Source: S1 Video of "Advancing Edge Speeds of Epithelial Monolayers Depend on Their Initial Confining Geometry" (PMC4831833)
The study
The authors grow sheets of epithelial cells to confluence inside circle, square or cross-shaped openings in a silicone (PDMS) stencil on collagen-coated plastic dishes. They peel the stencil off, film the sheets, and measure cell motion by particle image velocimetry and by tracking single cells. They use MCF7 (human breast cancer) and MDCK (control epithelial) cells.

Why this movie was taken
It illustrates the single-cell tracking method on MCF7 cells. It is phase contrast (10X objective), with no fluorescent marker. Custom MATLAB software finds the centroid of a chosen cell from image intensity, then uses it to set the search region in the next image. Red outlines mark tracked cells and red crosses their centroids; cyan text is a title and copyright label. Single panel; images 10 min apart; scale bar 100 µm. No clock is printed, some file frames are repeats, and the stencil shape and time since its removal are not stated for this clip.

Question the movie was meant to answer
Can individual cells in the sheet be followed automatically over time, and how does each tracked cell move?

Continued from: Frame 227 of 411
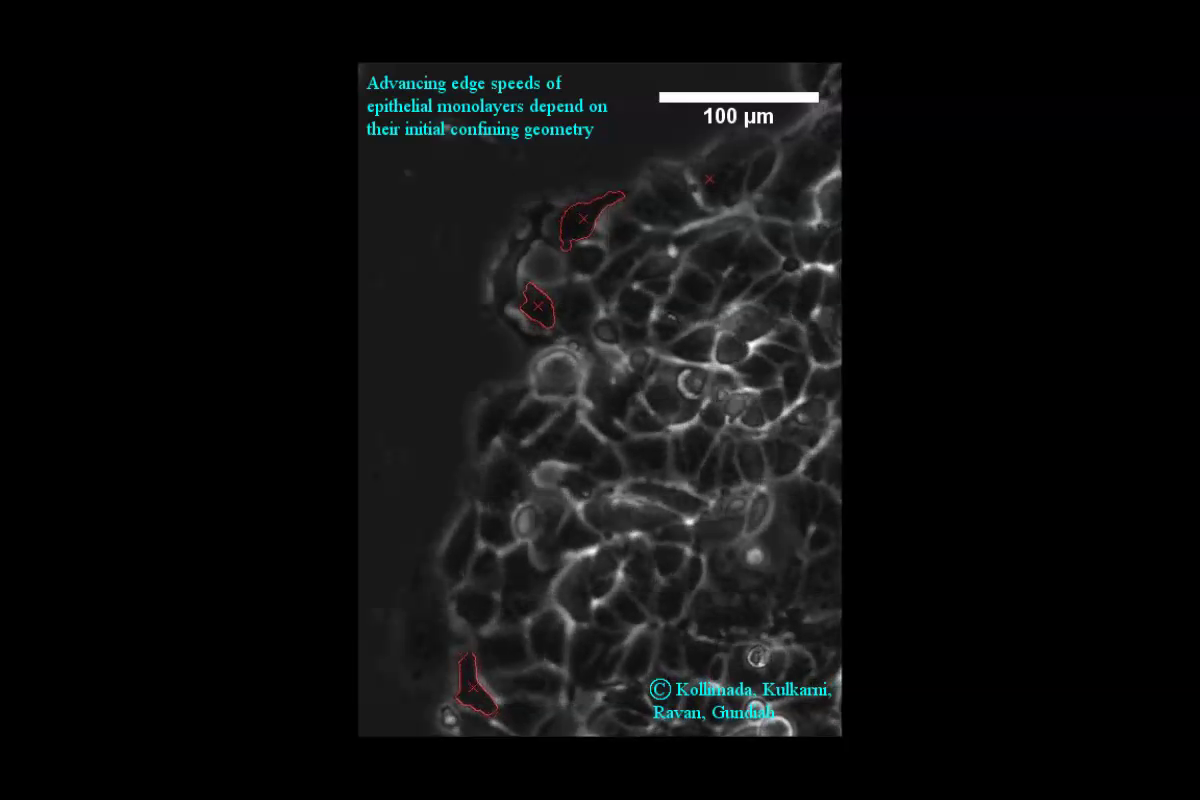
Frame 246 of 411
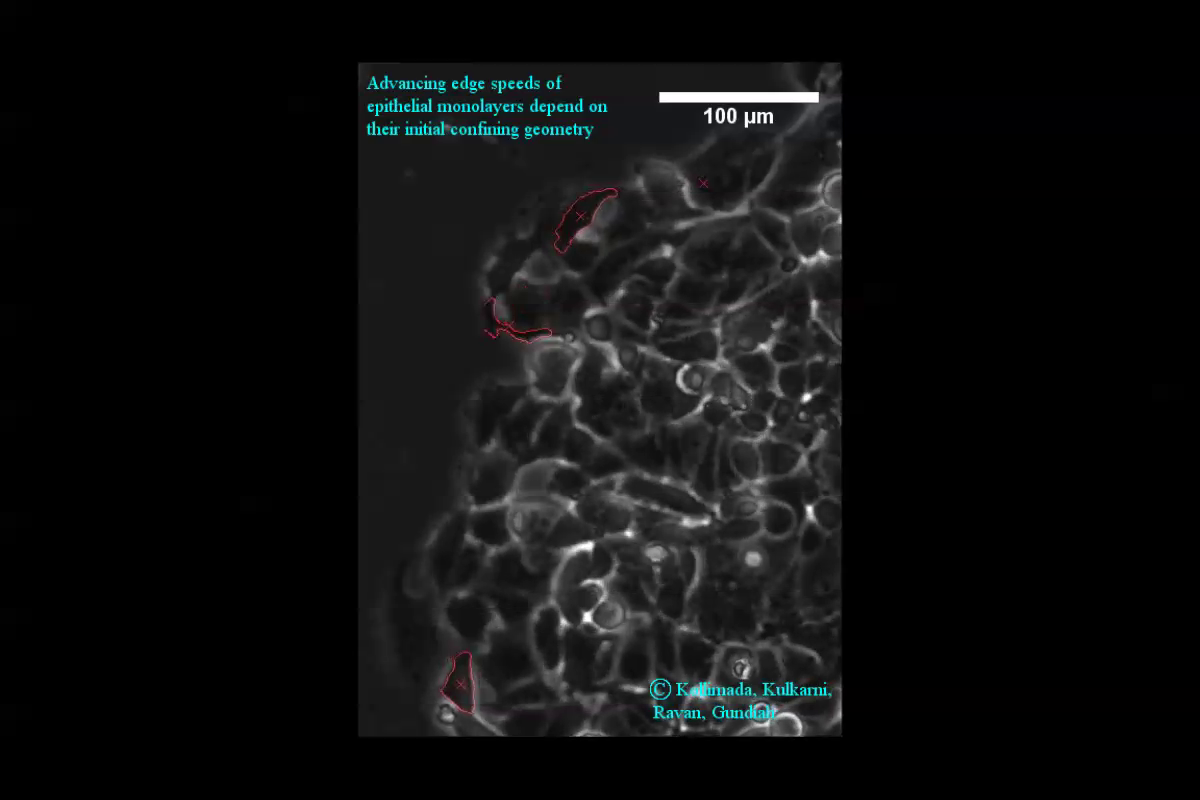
Cells inside the sheet keep rounding while the front advances unevenly. In the lower interior, a flat cell abruptly becomes a bright-rimmed sphere about 19 µm across and stays round. Mitotic entry is likely, but no split is visible. A nearby cell first turns into a dim, round body, then contracts late into a bright one about 12 µm across. Mitosis, extrusion and death all remain possible.

In the lower lobe, the oval cell I thought was entering mitosis loses its bright rim and broadens without a visible furrow, which weakens that reading. The smooth patch beside it widens and darkens steadily, with no granules or nucleus inside. A gap opening between cells now fits better than a swelling cell, probably because the front cells move outward faster than those behind them. Deeper in, a narrow, lens-shaped cell opens into a rounder outline, probably as neighbouring cells rearrange.

The bottom cell moves about 8 µm outward and the upper-middle cell only 2. The bay-side centroid's 23 µm shift is not migration of that size: its outline shrinks, then jumps late onto a thin crescent along the lobe's edge. The top cross still has no outline.

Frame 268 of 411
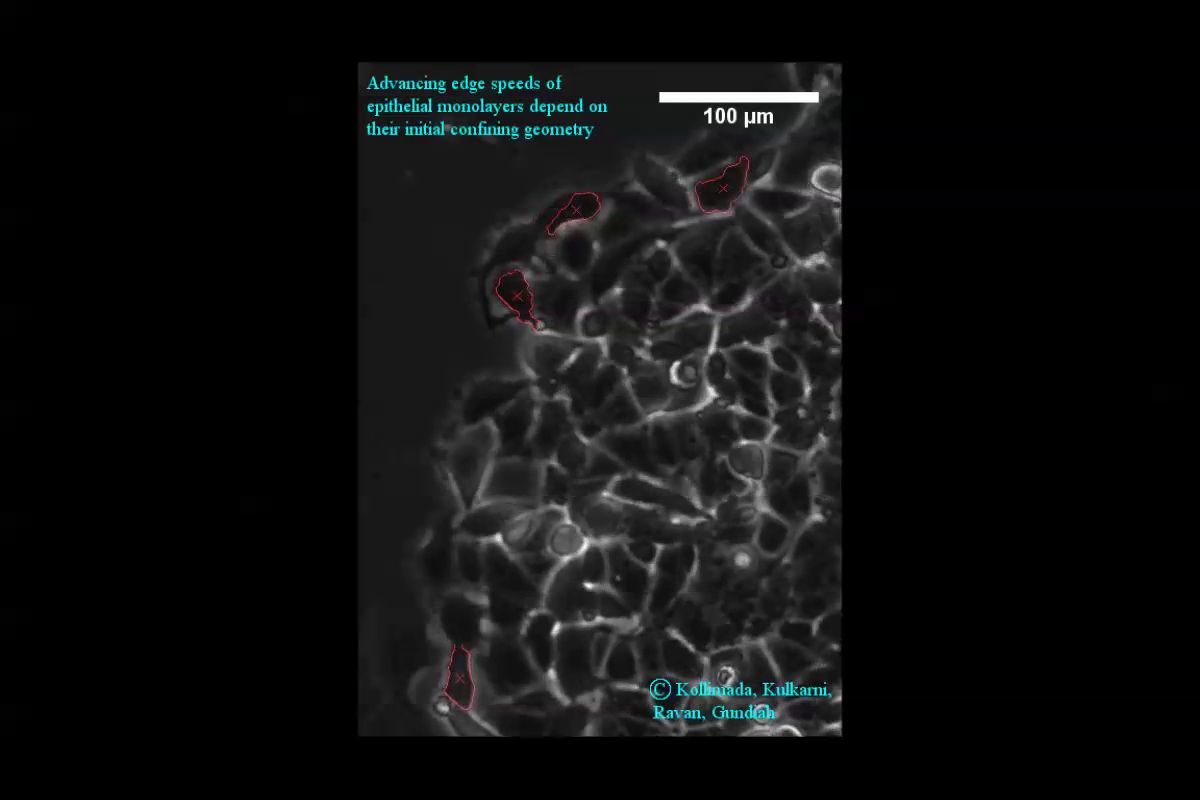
Cells in the crowded interior keep rounding and then settling back into the sheet. The sphere in the lower interior gives way early to smaller round bodies that flatten into polygons, so division is likely; the neighbouring lens-shaped cell also rounds there, though, so I cannot assign the daughters. The 12 µm bright body dims, widens and flattens, which argues against the death or extrusion I left open. Beside the domed cell of the lower lobe, a dark, angular cell rounds mid-interval into a sphere about 19 µm across and stays unsplit, probably in mitosis.

The bay's lower-lip dome flattens into polygons, consistent with crowding easing as the sheet spreads. In the lower lobe, the widening patch becomes a smooth, featureless area about 38 by 25 µm, close in brightness to the open dish. It is probably a pocket of bare collagen, closed off from the open dish only by front cells.

The upper-middle cell moves about 5 µm, mainly outward, and becomes more compact; the bottom one shifts about 4 µm along the margin. The bay-side outline leaves the false crescent early, then its centroid moves roughly 7 µm. The top outline returns only at the end, so its inward jump is reacquisition, not migration.

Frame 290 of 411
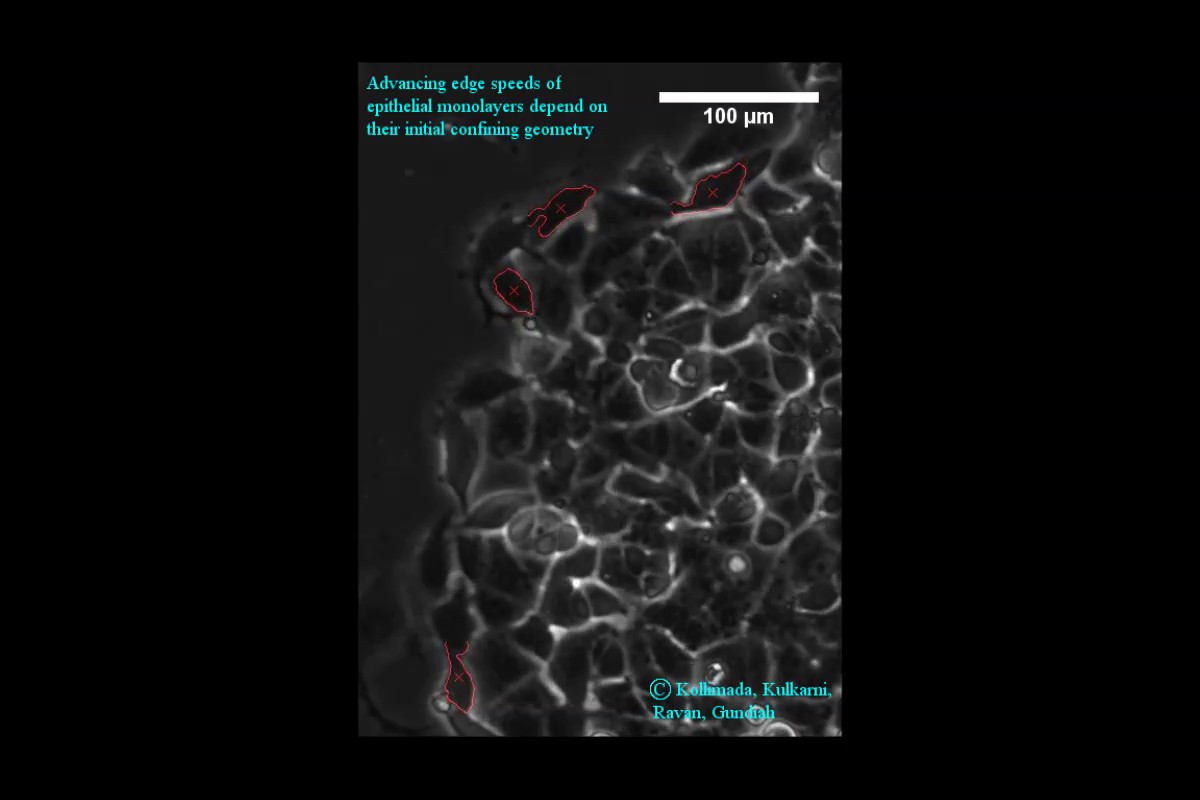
Division and protrusion continue within and at the edge of the sheet. The unsplit sphere behind the lower lobe, which I suspected was mitotic, gives way about mid-interval to two smaller, touching round bodies, about 13 µm across. They stay embedded beside a domed neighbour, so division is now the best reading.

Near the bottom tracked cell, a broad, smooth-edged protrusion swells roughly 25 µm onto open collagen by mid-interval, then becomes faint. It is probably a thin lamella, though a large bleb or a neighbour's protrusion is possible. The tracked body moves only about 1 µm, so protrusion here is not yet matched by body movement.

Beside the ringed cell, a flat neighbour thickens late into a lobed, bright-rimmed dome; crowding or early rounding both fit.

The upper-middle cell moves about 10 µm outward. The bay-side centroid moves 4 and the top one 7, but their outlines lose and gain tails, so neither distance is pure migration.

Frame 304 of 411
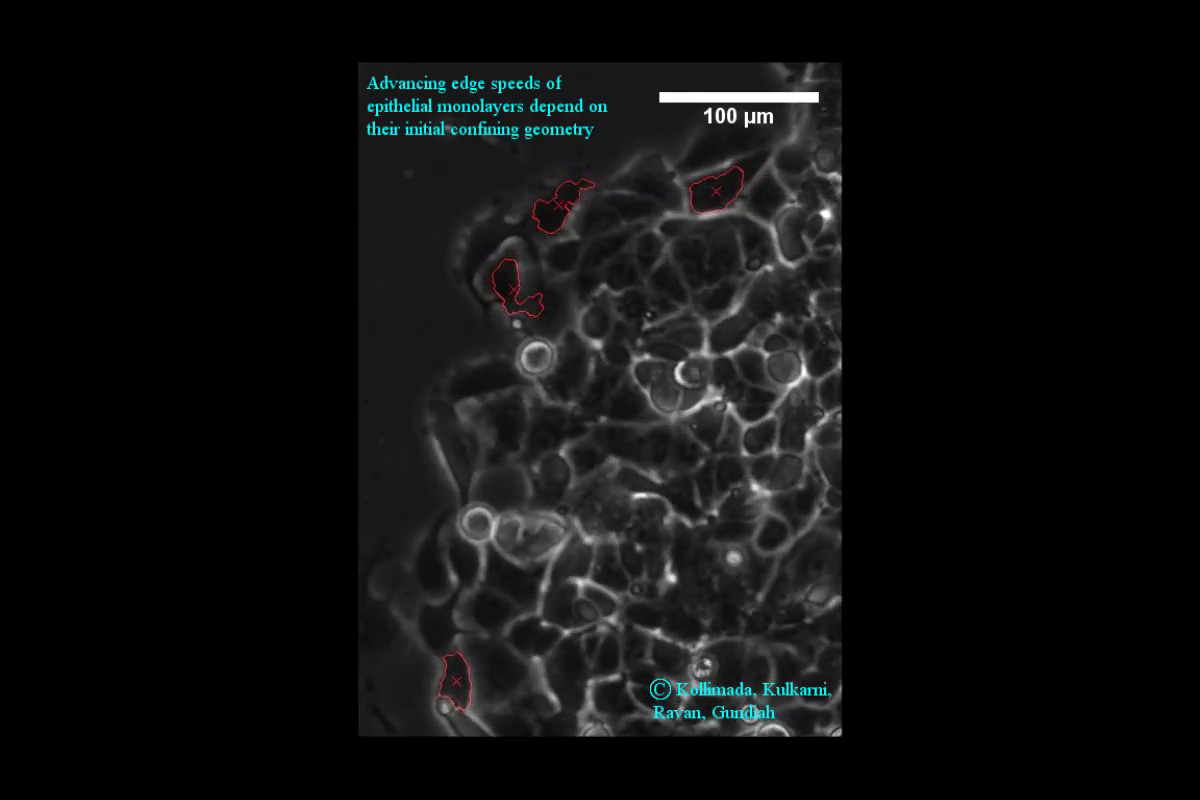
Two cells near the margin have rounded up, probably to enter mitosis, while the sheet around them stays continuous. At the bay's inner end, a pale, irregular cell becomes a bright-rimmed sphere about 22 µm across early in the interval. Slightly later, a flat, crescent-shaped cell at the edge of the lower lobe gives way to another sphere of similar size, pressed against its domed neighbour. Cortical actomyosin and raised internal pressure probably drive this abrupt shape change. Both spheres stay in place without splitting, so division is not yet shown, and detachment remains possible.

Deeper in, a cell to the right of the ringed cell becomes a dimmer round body late, perhaps early rounding. An elongated interior cell loses its distinct outline, consistent with spreading or overlap by neighbours.

The thin front beyond the bay-side cell reaches roughly 10 µm further out, but its centroid barely moves, partly because its outline spills backward at the end. The other three centroids shift only 2–3 µm, so protrusion again outpaces measured body movement.

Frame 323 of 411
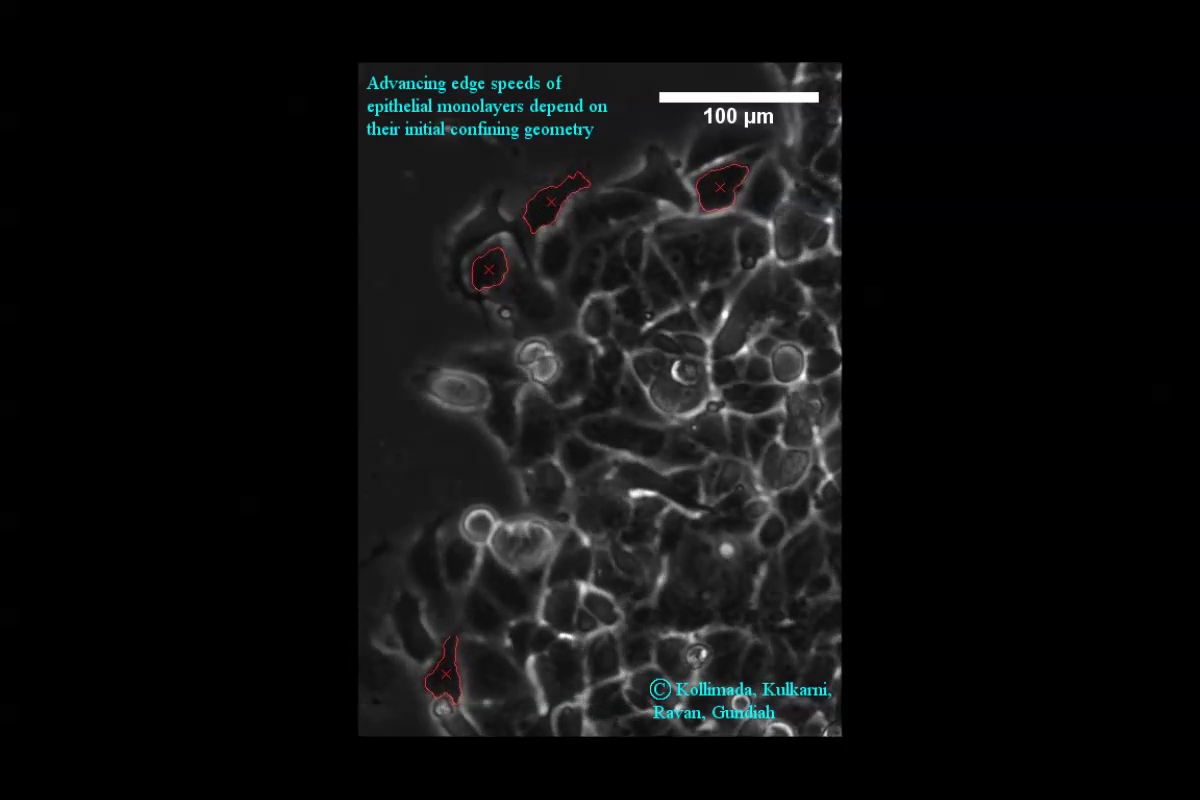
A front cell that bridged the two lobes below the bay lost its hold on the lower lobe, so the sheet's margin opened there. First, the cell's body gathered toward the upper lobe while its lower end thinned into a tether reaching the rounded cell. Behind it, a smooth dark area enlarged, probably bare substrate. The tether then disappeared abruptly, and the cell became a bright-rimmed oval about 39 µm long. Contractile tension probably outlasted its adhesion, although mitotic rounding could also have triggered the release.

The sphere at the bay's inner end split late into two touching bodies, making division the best reading. The sphere beside the domed cell remains unsplit, while its neighbour becomes more compact.

The bay-side centroid shifts about 20 µm: nearly half comes when its outline sheds a backward spill, and about 11 µm is steady outward movement. The bottom cell moves about 8 µm outward, the upper-middle one 6; the top one shifts 4.

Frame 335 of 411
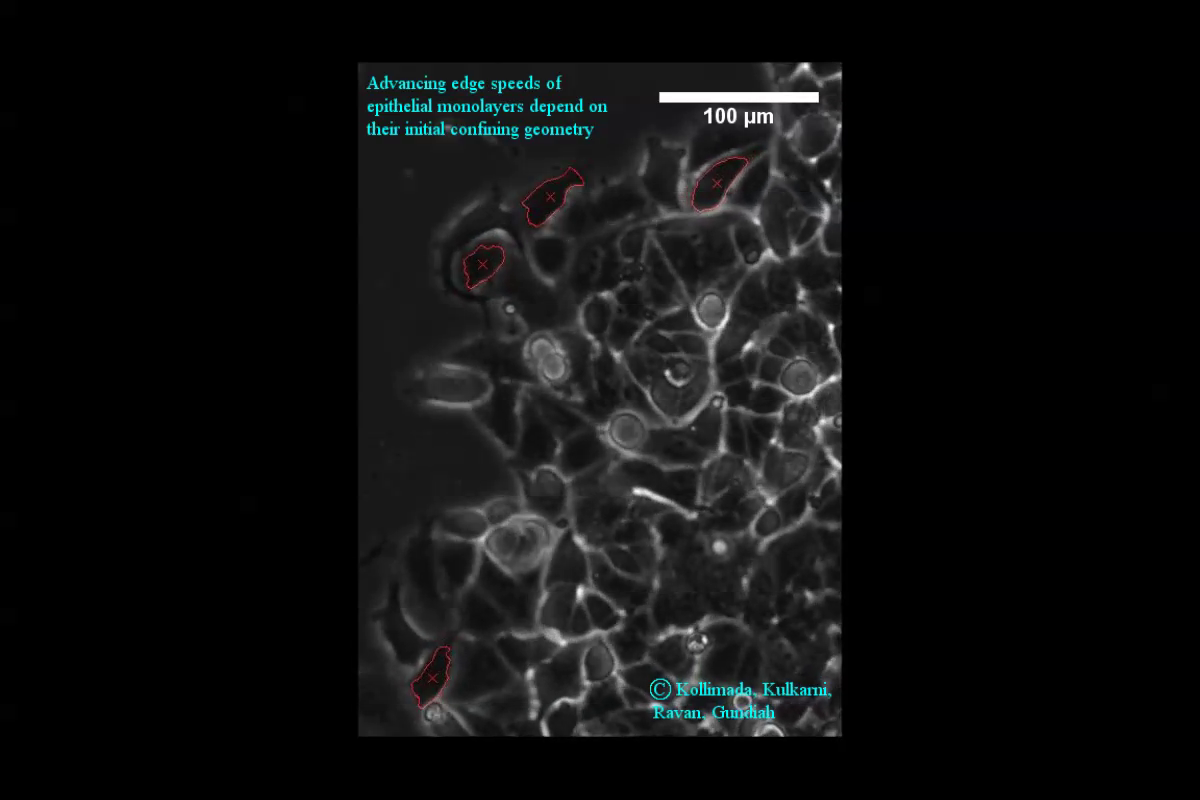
Cells are passing through rounding and respreading at several places while the sheet stays connected. The sphere beside the domed cell splits early into two small touching bodies, which flatten into ovals against their neighbours within a few frames. That settles its fate as division, with quick readhesion. The pair at the bay's inner end stays raised, so its daughters are slower to spread.

In the interior, a small angular cell above the ringed cell thickens from mid-interval and becomes a sphere about 20 µm across. A second sphere, about 23 µm across, forms where one end of an elongated cell lay. Mitotic rounding is likely for both, but neither has split.

The front cell that lost its lower tether dims and lengthens to roughly 47 µm, pointing onto open collagen. It is probably respreading, which weakens the idea that mitosis triggered its release.

The bottom centroid shifts about 9 µm outward, partly because its outline drops a thin tail. The bay-side one moves about 5 µm, and the others 3–4.

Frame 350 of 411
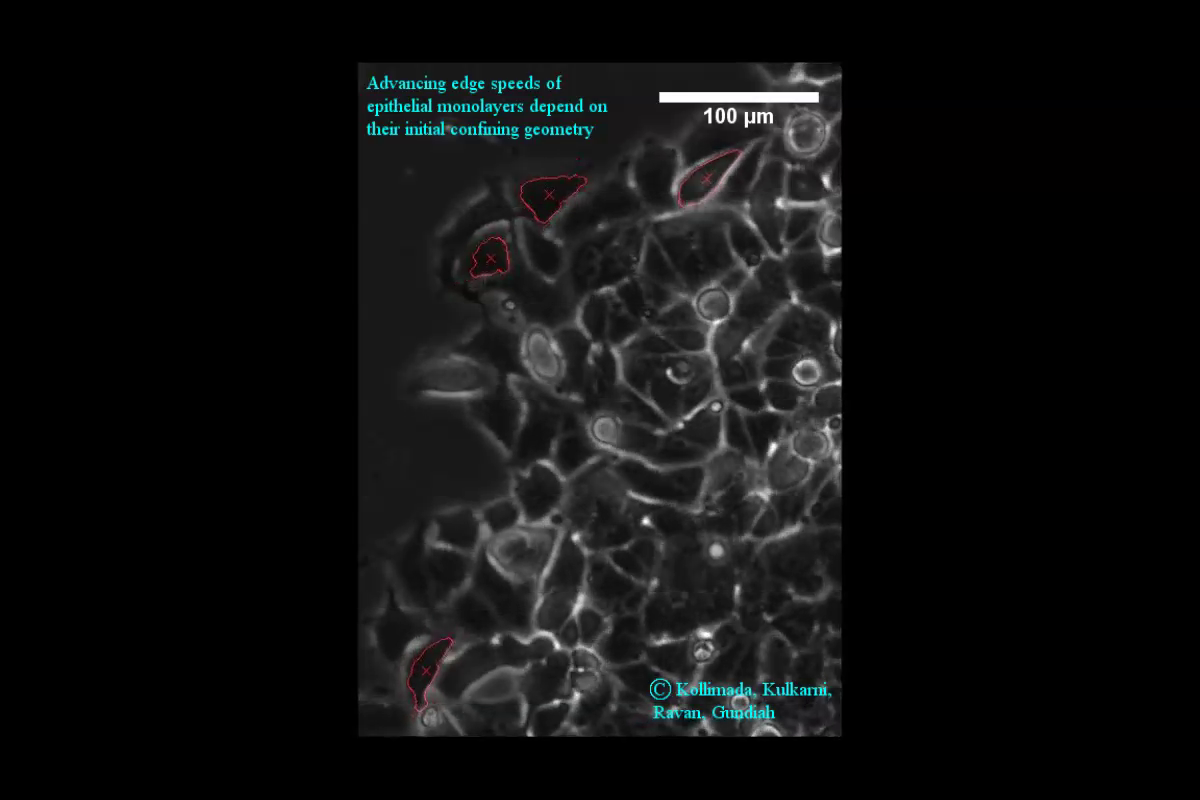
Mitotic rounding continues through the sheet, and the phase after rounding now differs from cell to cell. In the lower interior, an oval cell rounds up by mid-interval, then gives way to two small touching bodies, best read as division. The sphere above the ringed cell stays whole. The sphere below it, and the round cell to the ringed cell's right, each abruptly give way to a bright body about 17 µm across. A paler, flatter body lies against each bright one soon afterwards, so divisions tilted to the dish, with daughters at different heights, now fit best; death or extrusion is not excluded, especially for the right-hand cell, which becomes very bright. A new sphere about 26 µm across forms near the upper margin.

The lower-lobe daughters flatten into dark polygons, completing their respreading. The pair at the bay's inner end now looks like one oval, so its daughters overlap or its furrow regressed; my division reading is less secure.

The top centroid moves about 7 µm outward and the bottom one 6. The bay-side one shifts 6 inward after two outline spills, so retreat is uncertain; the upper-middle cell stalls.

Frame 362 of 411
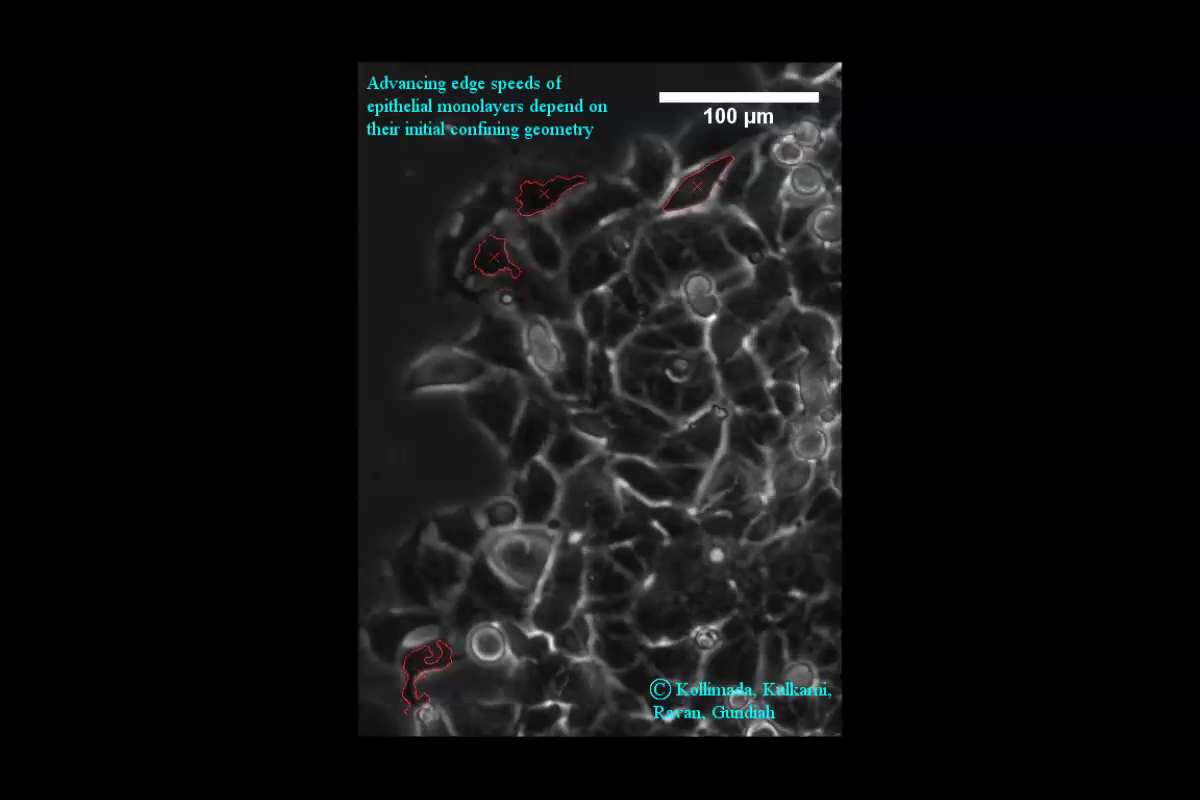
Several rounded cells resolve their fates in this interval, mostly by division or respreading. The sphere above the ringed cell abruptly splits early into two touching bodies that stay joined and raised, so mitosis is now the best reading; their unequal brightness probably reflects different heights. Near the upper margin, a second sphere forms early beside the 26 µm one, which itself gives way to two smaller bodies at the very end, probably a division.

The very bright cell to the ringed cell's right dims and broadens irregularly, and the shrunken sphere below it flattens into a small oval. Both changes argue against the death or extrusion I left open. In the lower lobe, a flat, lens-shaped cell swells and rounds into a sphere about 22 µm across without splitting, probably entering mitosis.

The top centroid drifts about 9 µm along the margin and slightly inward, the upper-middle one about 3. The bay-side one shifts only 2 after a spill. The bottom outline breaks into a hook, so its migration cannot be judged.

